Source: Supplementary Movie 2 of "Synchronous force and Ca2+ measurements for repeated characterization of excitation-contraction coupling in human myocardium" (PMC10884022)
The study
The authors culture thin slices of left ventricle from failing human hearts removed at transplantation, for 3-4 weeks in chambers with a force sensor and stimulation electrodes. They then record force and intracellular calcium together under electrical stimulation.

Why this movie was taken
It shows the raw calcium imaging of a living slice under programmed electrical stimulation. No drug is mentioned and no uncoupler was used to stop motion. The slice is loaded with CalRed R525/650, a ratiometric dye excited at about 480 nm: when it binds calcium, emission rises at 525 nm and falls at 650 nm. An image splitter records both bands at once; the two stacked panels are presumably these two views of the same area, but are unlabelled, so which is which is unsure. 20x objective, 100 frames/s, printed clock in ms (10 ms steps, digits partly overlapping), about 14 s in total. Scale bar 135 µm. The protocol uses 0.5-2 Hz pacing and pauses; the schedule for this clip is not stated.

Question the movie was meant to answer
How do the dye signal in each band and the tissue position behave over time during programmed stimulation?

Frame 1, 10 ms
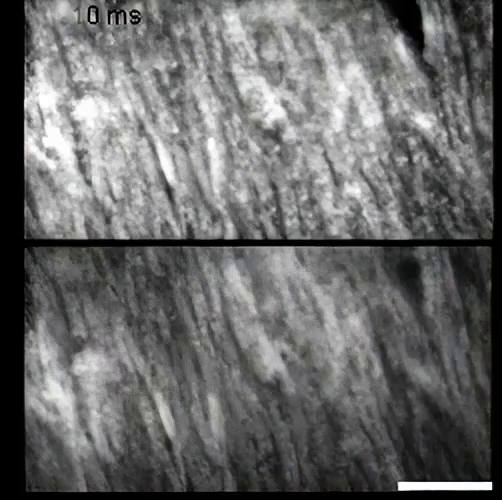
The slice is a sheet of living human ventricular muscle. Its cardiomyocytes still lie in parallel, as strands roughly one to two cells wide, separated by dark clefts that are probably connective tissue or small vessels. The same bright spindle-shaped cell and the same dark gap appear in both panels, which supports their being two emission bands of one area.

In working myocardium, a stimulus depolarises the cells and gap junctions pass the excitation on. L-type channels admit a little calcium, which makes ryanodine receptors release much more from the sarcoplasmic reticulum. Calcium binding to troponin C lets myosin pull on actin. SERCA and the sodium-calcium exchanger then clear the calcium, and the cells relax; in failing hearts this clearance is often slow.

Pacing will test whether each stimulus produces this cycle. A calcium rise should move the two bands in opposite directions, while contraction, left free here, should shift both views together.

For now the strands look sharp and unblurred, compatible with rest, but a single frame cannot separate diastole from a held contraction. Nor does brightness give calcium: the cells that are bright in both bands probably hold more dye, or autofluorescent material such as lipofuscin.

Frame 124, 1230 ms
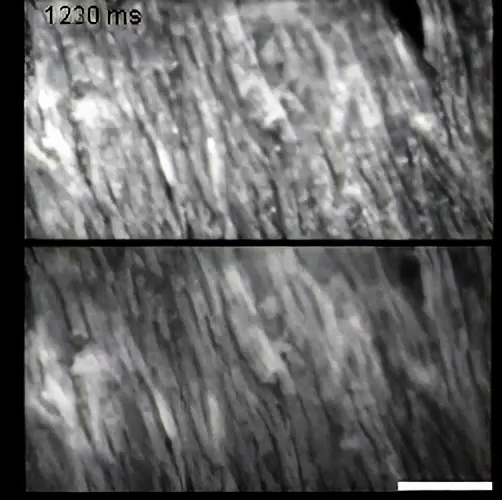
The muscle releases calcium, twitches once and relaxes. The cells still hold their resting position at 450 ms, yet the brighter panel has already dimmed by about 6% and the other has brightened by about 6%. Opposite changes in still tissue are hard to blame on movement or focus. They are what calcium binding to the dye predicts, which makes the brighter panel very probably the 650 nm band. Each change reaches about 9% by 480 ms.

Contraction follows. The patch first moves along the strands, about 12 µm by 540 ms, then swings across them to about 21 µm from rest near 580 ms. At 630 ms it is still about 18 µm to the side, although roughly half of the calcium signal has gone. Only 2 µm remains at 810 ms, and the cells are back by 1020 ms. The spindle-shaped cell and the dark gap move together in both panels, so this is tissue motion; the sideways part is probably drag from contraction elsewhere in the anchored slice.

A paced beat is the likeliest cause, though no stimulus marker is visible. Rest at 1020 and 1230 ms argues against 2 Hz pacing, if the printed clock is true.

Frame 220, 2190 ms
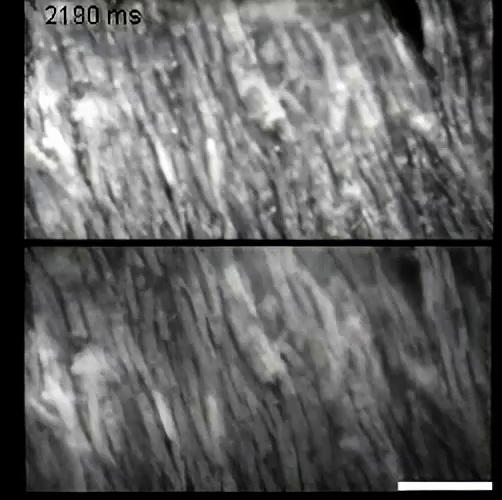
The muscle fires a second calcium transient, contracts and relaxes back to the same resting place, so the movement is a repeatable, elastic twitch and not drift. The cells are at rest at 1560 ms and still within half a micrometre of rest at 1680 ms, when the brighter panel has already dimmed and the other has brightened. By 1710 ms the two changes are each about 9%, and the cells have moved about 7 µm, mostly along the strand axis. By 1860 ms they lie about 18 µm to the side of rest, with the axial shift nearly gone, and by 2040 ms less than 2 µm remains.

The calcium signal therefore leads the movement, as expected if release from the sarcoplasmic reticulum switches on myosin. The change of direction suggests that different regions pull and relax with different timing: perhaps nearby fibres shorten first, then the wider anchored slice drags this patch sideways. Movement of the mount cannot be excluded.

The second twitch begins 1.23 s after the first, about 0.81 Hz on the printed clock, though two beats cannot prove a fixed rate. Full mechanical recovery suggests calcium is cleared well enough for the tissue to relax.

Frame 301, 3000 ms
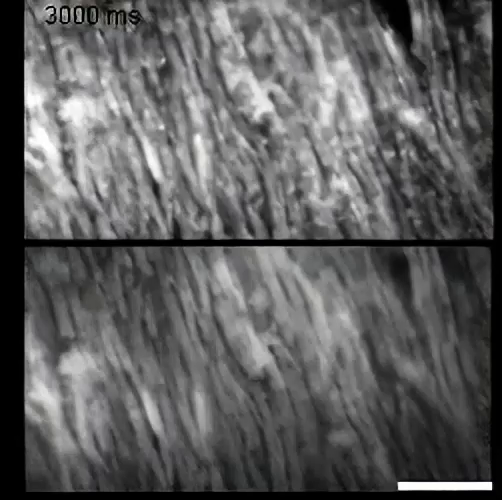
The muscle starts a third beat after a long, quiet diastole. The cells keep their resting position from 2190 ms until at least 2850 ms, so whatever calcium remained did not drive visible movement. At 2910 ms they are still at rest, but the brighter panel has dimmed by about 6% and the other has brightened by about 5%. Calcium has risen across the patch before it moves.

By 3000 ms the patch has been carried roughly 19 µm obliquely, about 12 µm along the strands and 14 µm across them, with the spindle-shaped cell and dark gap moving together in both bands. Nearly all of this movement develops within 90 ms, as expected when calcium release switches on many electrically coupled cells together. It again combines shifts along and across the strands, fitting local shortening plus drag from the rest of the slice.

This beat begins 1.23 s after the second, the same interval as before, so the rhythm is about 0.81 Hz on the printed clock. That fits steady pacing; a regular spontaneous focus remains possible.

At 3000 ms the brighter panel is about 8% below its resting level and the other about 6% above. Opposite changes of this size support a calcium transient.

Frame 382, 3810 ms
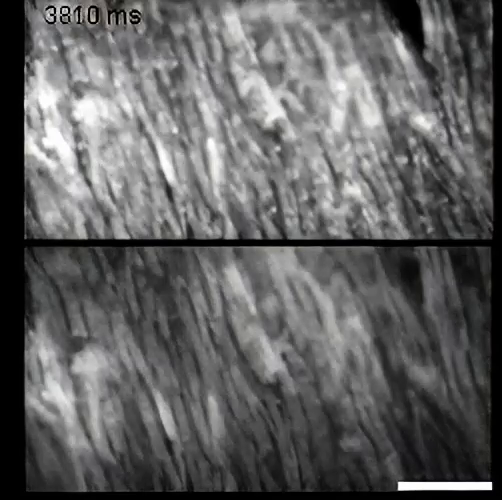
The muscle completes its third twitch and settles into another quiet diastole. From about 19 µm off rest at 3000 ms, the cells reach their furthest point, about 21 µm, within the next 30 ms. At 3150 ms they are still roughly 12 µm to the side, within 2 µm of rest at 3270 ms, and hold there through 3810 ms. The return bends: movement along the strands is already recovered by 3150 ms and the sideways offset goes last. This fits local fibres re-lengthening before the wider slice stops dragging them, though the mount's recoil could contribute.

Calcium falls ahead of the movement. As the cells relax, the brighter panel recovers from about 8% below rest to 2% below by 3270 ms, and the other loses its brightening, which is nearly gone by 3150 ms. SERCA and sodium-calcium exchange would produce this by lowering cytosolic calcium until myosin stops pulling. The remaining diastole would let the sarcoplasmic reticulum refill, which cannot be seen here.

The twitch lasts about 0.4 s, and no new beat follows for at least 0.81 s after onset, so 2 Hz pacing is again excluded on this clock.

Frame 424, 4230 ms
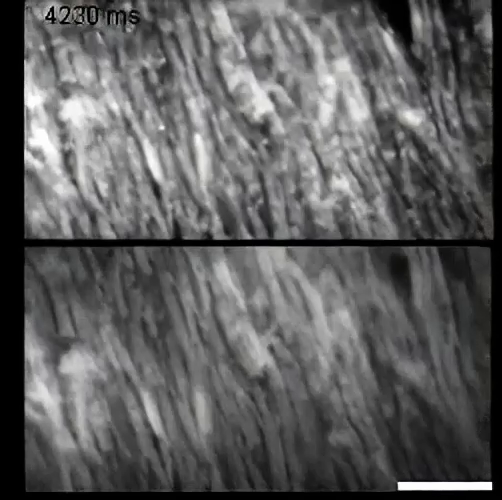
The muscle begins a fourth beat on schedule. The cells keep their resting position through about 4140 ms. By 4170 ms the patch has moved about 7 µm, mostly along the strands, and by 4230 ms it lies about 18-19 µm from rest, some 12 µm along the strands and 14 µm across them. The second beat followed the same order, which strengthens the idea that an early pull along the fibres is followed by drag from the wider slice. Most of this is bulk transport, but the axial shift is uneven, from about 8 µm at one edge of the field to about 14 µm toward the dark gap. The tissue itself therefore deforms, which movement of a rigid mount would not cause; sarcomere shortening is not resolved.

Four onsets fit a steady interval of 1.23 s, or 0.81 Hz. That regularity favours pacing. The repeatable size suggests similar calcium release and mechanical activation each time.

The brighter panel is about 9% darker by 4170 ms and the other about 9% lighter, and most of both changes remains at 4230 ms. The same opposite pair appears in the last resting frames before the movement, so it reports calcium better than it reports motion.

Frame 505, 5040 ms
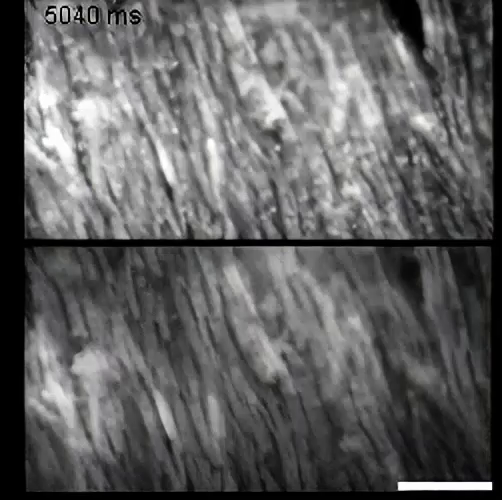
The muscle finishes its fourth twitch and returns to the same diastolic position, where it stays through 5040 ms. From about 18-19 µm off rest at 4230 ms, the patch has lost nearly all its displacement along the strands by about 4370 ms while still lying roughly 12 µm across them. By 4500 ms less than 2 µm remains, and by 4650 ms almost none. The third beat relaxed in the same order, so this looped path is reproducible. Local fibres probably re-lengthen first and release of tension elsewhere in the slice follows, with titin and collagen supplying the recoil.

The two bands return in opposite directions. The brighter panel climbs from about 8% below rest to 5% below by 4380 ms and 2% below by 4500 ms, while the other loses its 8% brightening almost completely by 4380 ms. Calcium leaving the dye explains both, and it is well under way while the patch is still displaced.

Motion ends within about 0.4 s of onset, much as in the third beat, so relaxation shows no sign of slowing from beat to beat. The quiet tissue still fits a 1.23 s interval, with the next beat expected near 5.4 s.

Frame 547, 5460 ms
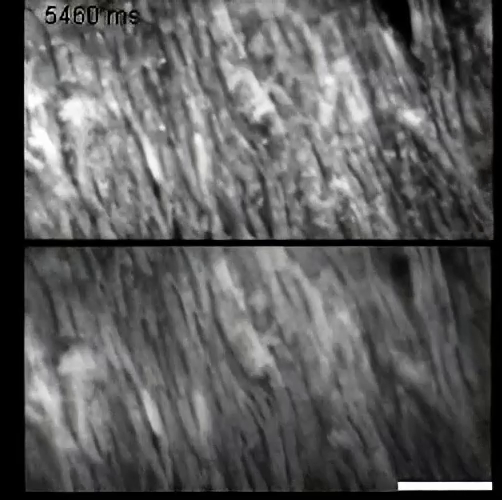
The muscle fires its fifth beat when expected. The cells stay in their resting position through about 5370 ms, have moved about 7 µm by 5400 ms, mostly along the strands, and lie about 18 µm from rest by 5460 ms. Most of the later movement is sideways, as in beats two and four. Myosin is probably already shortening the local fibres before the wider slice drags them.

Five onsets fit a steady interval of 1.23 s, or 0.81 Hz. That supports pacing, and the similar displacement suggests similar activation on each beat.

At 5370 ms, with the cells still at rest, the brighter panel has dimmed by about 6% and the other has brightened by as much; by 5400 ms each change is 9-10%. Because the opposite changes begin before the movement, calcium binding to the dye is a much better explanation than motion, and the brighter panel is very probably the 650 nm band. The ratio of the two bands rises by about a fifth, which cannot be converted to a calcium concentration without calibration.

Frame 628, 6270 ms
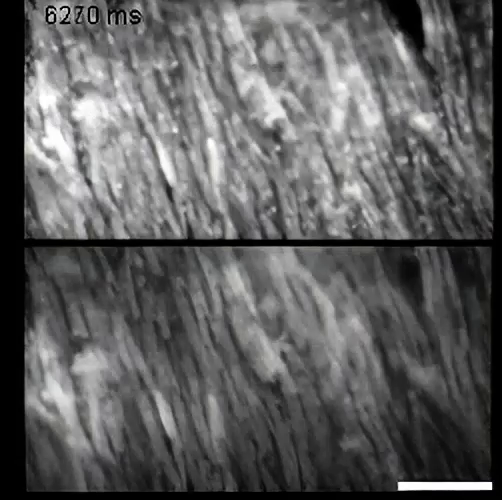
The muscle relaxes from its fifth beat and enters another quiet diastole. The cells lie about 18 µm from rest at 5460 ms. By 5610 ms they have recovered their position along the strands without passing it, yet remain roughly 11 µm to the side. Only about 2 µm is left at 5730 ms and almost none by 5850 ms, and they hold there through 6270 ms. The sideways offset again disappears last, so the timing of release across the slice is highly reproducible.

Between 5460 ms and diastole the brighter panel recovers from about 8% below rest to 2% below by 5730 ms, while the other falls from 9% above rest to near its resting level. This reverses the change at onset. Dye losing calcium as SERCA and the sodium-calcium exchanger clear it would do this. By 5610 ms three quarters of the calcium signal has gone while more than half of the displacement remains, so calcium falls ahead of mechanical relaxation.

The long rest keeps 0.81 Hz plausible, with the next beat due near 6.6 s.

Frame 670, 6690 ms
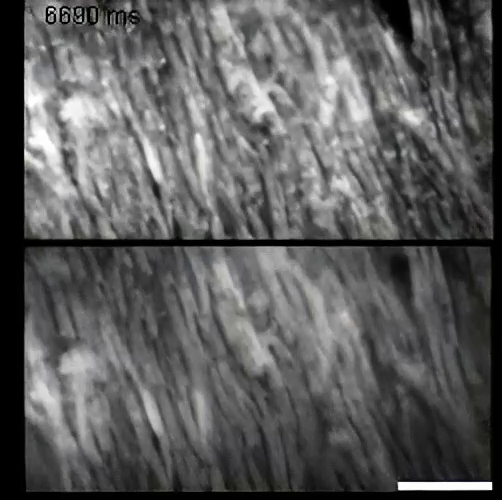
The muscle fires its sixth beat on time. The cells stay at their resting position through 6600 ms, have moved about 7 µm by 6630 ms, mainly along the strands, and lie about 18 µm from rest by 6690 ms after a mostly sideways shift. That repeats the sequence of beats two, four and five, as expected if activation and load are spread across the slice in the same way each time.

Six onsets fit a steady interval of 1.23 s, so drive near 0.8 Hz, within the protocol's pacing range, remains the best reading.

At 6600 ms, with the cells still in their resting place, strands throughout the brighter panel have darkened by about 7% and the other panel has lightened by about 7%. By 6630 ms the changes are 8-9%, close to their maximum, with only a third of the movement done. Calcium therefore rises before the tissue is visibly pulled, as excitation-contraction coupling predicts: released calcium has to reach troponin C before myosin can work. Opposite changes in still tissue make a focus change a poor explanation and support the brighter panel as the 650 nm band.

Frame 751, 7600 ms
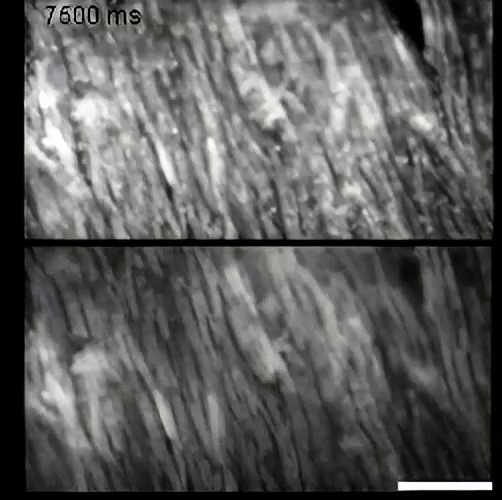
The muscle relaxes from its sixth beat and spends the rest of the interval in diastole. About 18 µm from rest at 6690 ms, the cells have regained all but about 1 µm of their position along the strands by 6810 ms, but still lie roughly 15 µm to the side. By 6960 ms they are within 2 µm of rest, and they hold there through about 7500 ms, the time of the last frame here. Local fibres again seem to lengthen before the wider slice lets go, and diastolic position shows no creep after six beats, so there is no mechanical sign of incomplete relaxation building up.

The brighter panel regains brightness, from about 8% below rest at 6690 ms to 2% below by 6960 ms, and the other darkens back to its resting level, as dye losing calcium to SERCA and exchanger clearance would produce. A small tail follows after the cells stop moving: the ratio of the bands keeps drifting down by about 2-3% until roughly 0.7 s after onset. Slow late clearance of calcium may cause most of this, with some contribution from dye bleaching.

The pause still fits the 1.23 s rhythm, with the next beat due near 7.8-7.9 s.

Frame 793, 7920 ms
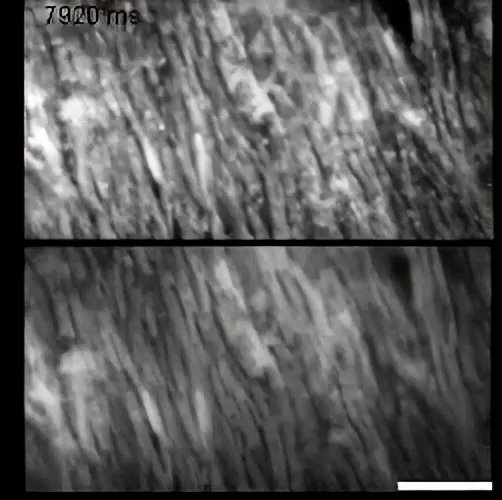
The muscle fires its seventh beat on schedule. The cells hold their diastolic position until about 7830 ms, have moved about 7 µm by 7860 ms, mainly along the strands, and lie about 18 µm from rest by 7920 ms after a mainly sideways shift. Position and timing repeat the sixth beat closely, so neither fatigue nor progressive strengthening shows in the motion. Seven onsets still fit a steady interval of 1.23 s, as constant pacing near 0.8 Hz would give.

At 7830 ms, before the cells move, the brighter panel has darkened by about 6% and the other has lightened by about 5%; by 7860 ms each change is close to 9%. This is a rise in cytosolic calcium if the brighter panel is the 650 nm band. The spindle-shaped cell and a few other very bright cells change less than half as much in proportion to their brightness. In the other panel, however, where it is not saturated, the spindle-shaped cell gains about as much light as its neighbour. It therefore probably carries a normal dye response on top of steady extra light, such as lipofuscin or out-of-focus cells; in the brighter panel it is partly saturated, which hides some of its change.

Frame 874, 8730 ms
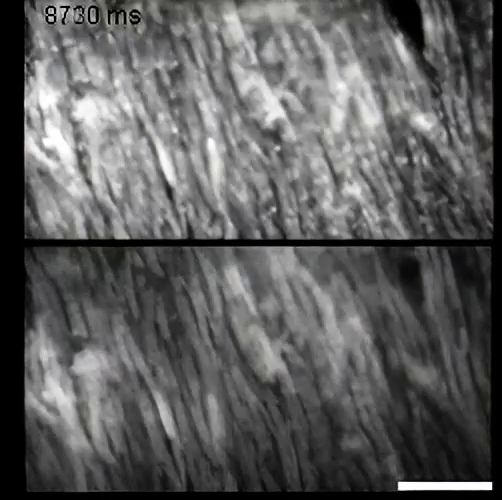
The muscle relaxes from its seventh beat and rests for the remainder of the interval. The cells lie about 18 µm from rest at 7920 ms. By 8070 ms they have regained their resting position along the strands, yet remain about 11 µm to the side. Only about 2 µm is left at 8190 ms and almost none by 8310 ms, and they hold there through 8730 ms. The axial shift ends at rest without passing it, so the local fibres re-lengthen smoothly while other parts of the slice still pull.

The brighter panel is lighter again by 8730 ms and the other darker, the same reversal seen after earlier beats and consistent with calcium leaving the dye. At 8070 ms the brighter panel has recovered about half of its dimming and the other has lost almost all of its brightening, while more than half of the displacement remains. Calcium thus falls ahead of mechanical relaxation, as known cardiac physiology predicts. The next beat is due near 9.1 s.

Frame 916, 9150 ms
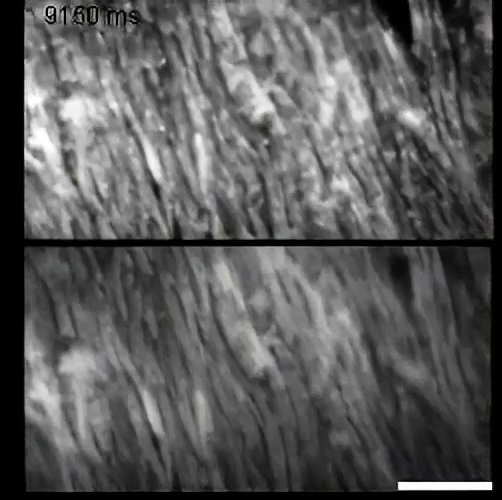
The muscle fires its eighth beat on time. The cells rest through about 9060 ms, have moved about 6 µm by 9090 ms, mainly along the strands, and lie about 18 µm from rest by 9150 ms after a mainly sideways shift. This matches beats six and seven in size and order. The calcium signal also repeats: the ratio of the bands rises by about 19-20% in each of these beats. The slice thus shows no alternation between strong and weak beats, which in failing myocardium can accompany unstable calcium cycling. Movement is only an indirect measure of force, however. Eight onsets fit a 1.23 s interval, and no pause or rate change in the stimulation has appeared yet.

At 9060 ms, with the cells still, the brighter panel's strands have darkened by about 6% and the other panel has lightened by about 4%; by 9090 ms both changes are near 9%, their full size. That is the pattern expected if sarcoplasmic reticulum release raises cytosolic calcium and the brighter panel is the 650 nm band. A loss of focus would not readily brighten one band while dimming the other, and the tissue has not yet moved.

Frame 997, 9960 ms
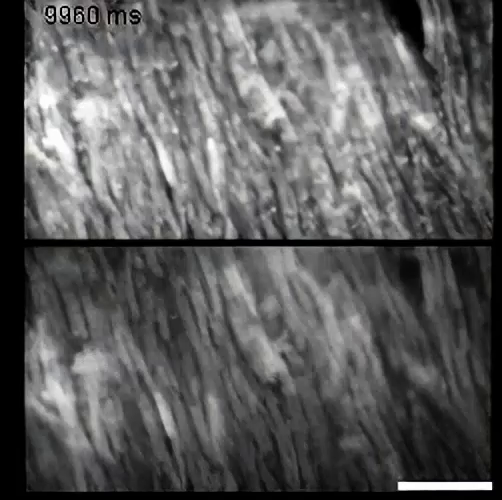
The muscle relaxes from its eighth beat and returns to its usual diastolic position. The cells lie about 18 µm from rest at 9150 ms. By 9270 ms all but about 1 µm of the shift along the strands has gone, yet they remain roughly 15 µm to the side. They are within 2 µm of rest by 9420 ms and hold there through 9960 ms. The curved return matches beat seven, so local fibres and tension elsewhere in the slice still unload in the same order.

The brighter panel is already lighter by 9270 ms, with much of the sideways offset left, and the other has lost most of its brightening. Dye losing calcium to SERCA and exchanger clearance would produce this opposite change.

In the still tissue from 9570 ms, no group of cells shows a local ratio change approaching that of a beat, and none twitches. There is thus no sign of spontaneous calcium release large enough to see between beats, though small sparks or waves could escape notice. The next beat is due near 10.3 s unless the programme pauses.

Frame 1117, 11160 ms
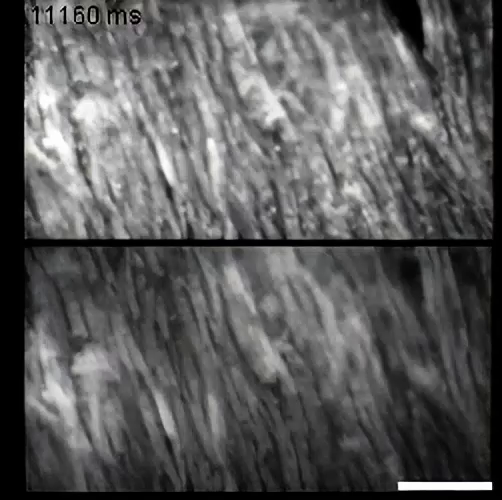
The muscle completes a ninth full beat and is again in diastole. The cells are at rest at 10170 ms, and by 10360 ms they lie roughly 15 µm away, about 10 µm of it along the strands. By 10560 ms they have regained their resting position along the strands while still about 8 µm to the side. They are back by 10770 ms and stay there. The onset, near 10.3 s, keeps the 1.23 s interval, so the drive still looks like constant pacing near 0.8 Hz, with no pause or extra beat.

Around 10360 ms the brighter panel's strands are about 9% darker and the other panel about 9% lighter, and both changes have reversed by 10770 ms. That again shows a calcium rise and its clearance.

The cells at 9960 and 11160 ms are at nearly the same point in the cycle and in the same place, so motion hardly affects this comparison. Both bands are slightly dimmer at the later time, by about 1%, continuing a slow fall since the start that is probably dye bleaching. The ratio of the bands shows no rise, so there is no sign of diastolic calcium building up. The next beat is due near 11.6 s.

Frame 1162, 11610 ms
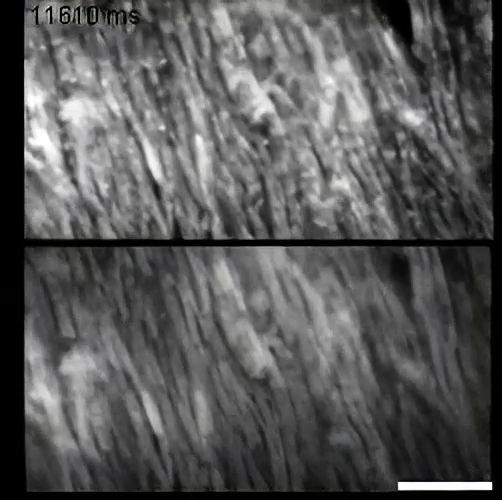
The muscle fires its tenth beat after another quiet diastole. The cells hold their resting position through about 11520 ms, have moved about 6 µm by 11550 ms, mainly along the strands, then swing mainly sideways to about 18 µm from rest by 11610 ms. The path matches earlier beats, so activation and load are probably still distributed across the slice in the same way.

The onset falls where a 1.23 s interval predicts. All ten onsets keep that interval to within about a millisecond, which favours an external pacing drive over a spontaneous focus, with no pause or rate change so far.

At 11520 ms, before the cells move, the strands in the brighter panel have darkened by about 6% and the other panel has lightened by about 7%; both changes are fullest at 11550 ms and slightly smaller at 11610 ms, while the movement is still growing. A signal that starts before the motion and is already receding before the motion peaks is not explained by motion. It fits a calcium rise with the brighter panel as the 650 nm band.

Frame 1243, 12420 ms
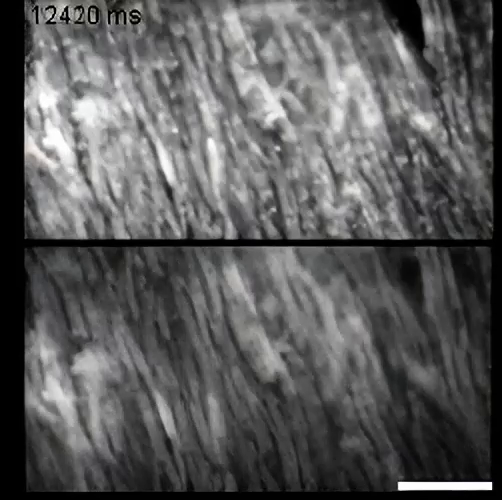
The muscle relaxes from its tenth beat and stays in diastole through 12420 ms. The cells lie about 18 µm from rest at 11610 ms. Near 11730 ms all but about 1 µm of the shift along the strands has gone, with roughly 15 µm of sideways offset left. Less than 2 µm remains by 11880 ms and almost none by 12030 ms. The order matches earlier beats, so elastic unloading shows no sign of fatigue.

Motion fills about 0.4 s of the roughly 1.23 s cycle, leaving about 0.8 s for calcium clearance and store refilling. At the protocol's fastest rate, 2 Hz, a twitch this long would leave little diastole unless relaxation sped up, which is where failing myocardium often struggles; this clip has not tested it.

By 11730 ms the brighter panel has recovered part of its dimming and the other most of its brightening, and both are back at their resting levels by 12420 ms, as calcium leaving the dye predicts. No local twitch or flash appears during rest. The next beat is due near 12.8 s.

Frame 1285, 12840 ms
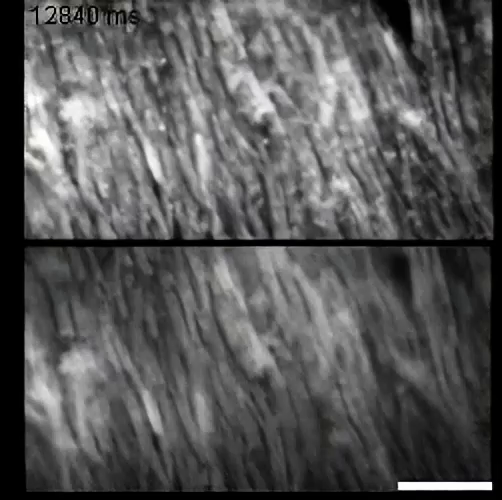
The muscle fires its eleventh beat when expected, again as one coupled sheet. The cells stay at rest through 12750 ms, have moved about 6 µm by 12780 ms, mainly along the strands, and lie about 18 µm from rest by 12840 ms after a mainly sideways shift. All eleven onsets still fit a steady 1.23 s interval, so constant pacing remains the best reading, with no pause or rate change.

By 12750 ms, in tissue that has not moved, strands across the brighter panel are about 5% darker and the other panel about 4% lighter. By 12780 ms both changes are near 9%, their full size, as a calcium rise predicts if the brighter panel is 650 nm. The spindle-shaped cell again changes proportionally less.

Almost every strand in the field has begun to change at the same sampled moment, with no visible wavefront. In mouse ventricular slices, excitation travels at about 0.2 m/s (PMC9880234), so a similar speed would cross this roughly 0.7 mm patch within a few milliseconds, faster than the 10 ms frame interval. A slow calcium wave creeping from cell to cell would look different.

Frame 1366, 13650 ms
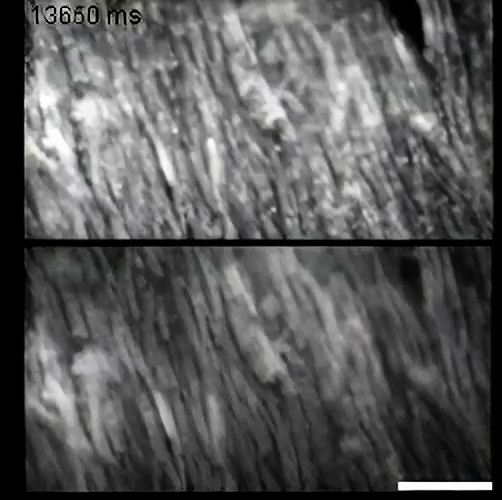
The muscle relaxes from its eleventh beat and stays in diastole through 13650 ms. About 18 µm from rest at 12840 ms, the cells have regained their resting position along the strands by 12990 ms, while still roughly 11 µm to the side. About 2 µm remains at 13110 ms and almost none by 13230 ms. Local fibres again re-lengthen before the wider slice lets go, with no slowing of relaxation late in the recording.

The brighter panel is already lighter by 12990 ms, while the tissue is still displaced, and the other has lost its brightening, as dye losing calcium predicts. Most of the calcium signal therefore ends with the twitch. A small tail follows: between 13230 and 13650 ms the tissue is still, but the ratio of the bands drifts down by a further 1-2%. This could be the last of the calcium being cleared, with slow dye bleaching adding to it.

Steady pacing puts the next beat near 14.0 s. No pause or rate change has appeared, so the slice's response to faster pacing remains untested here.

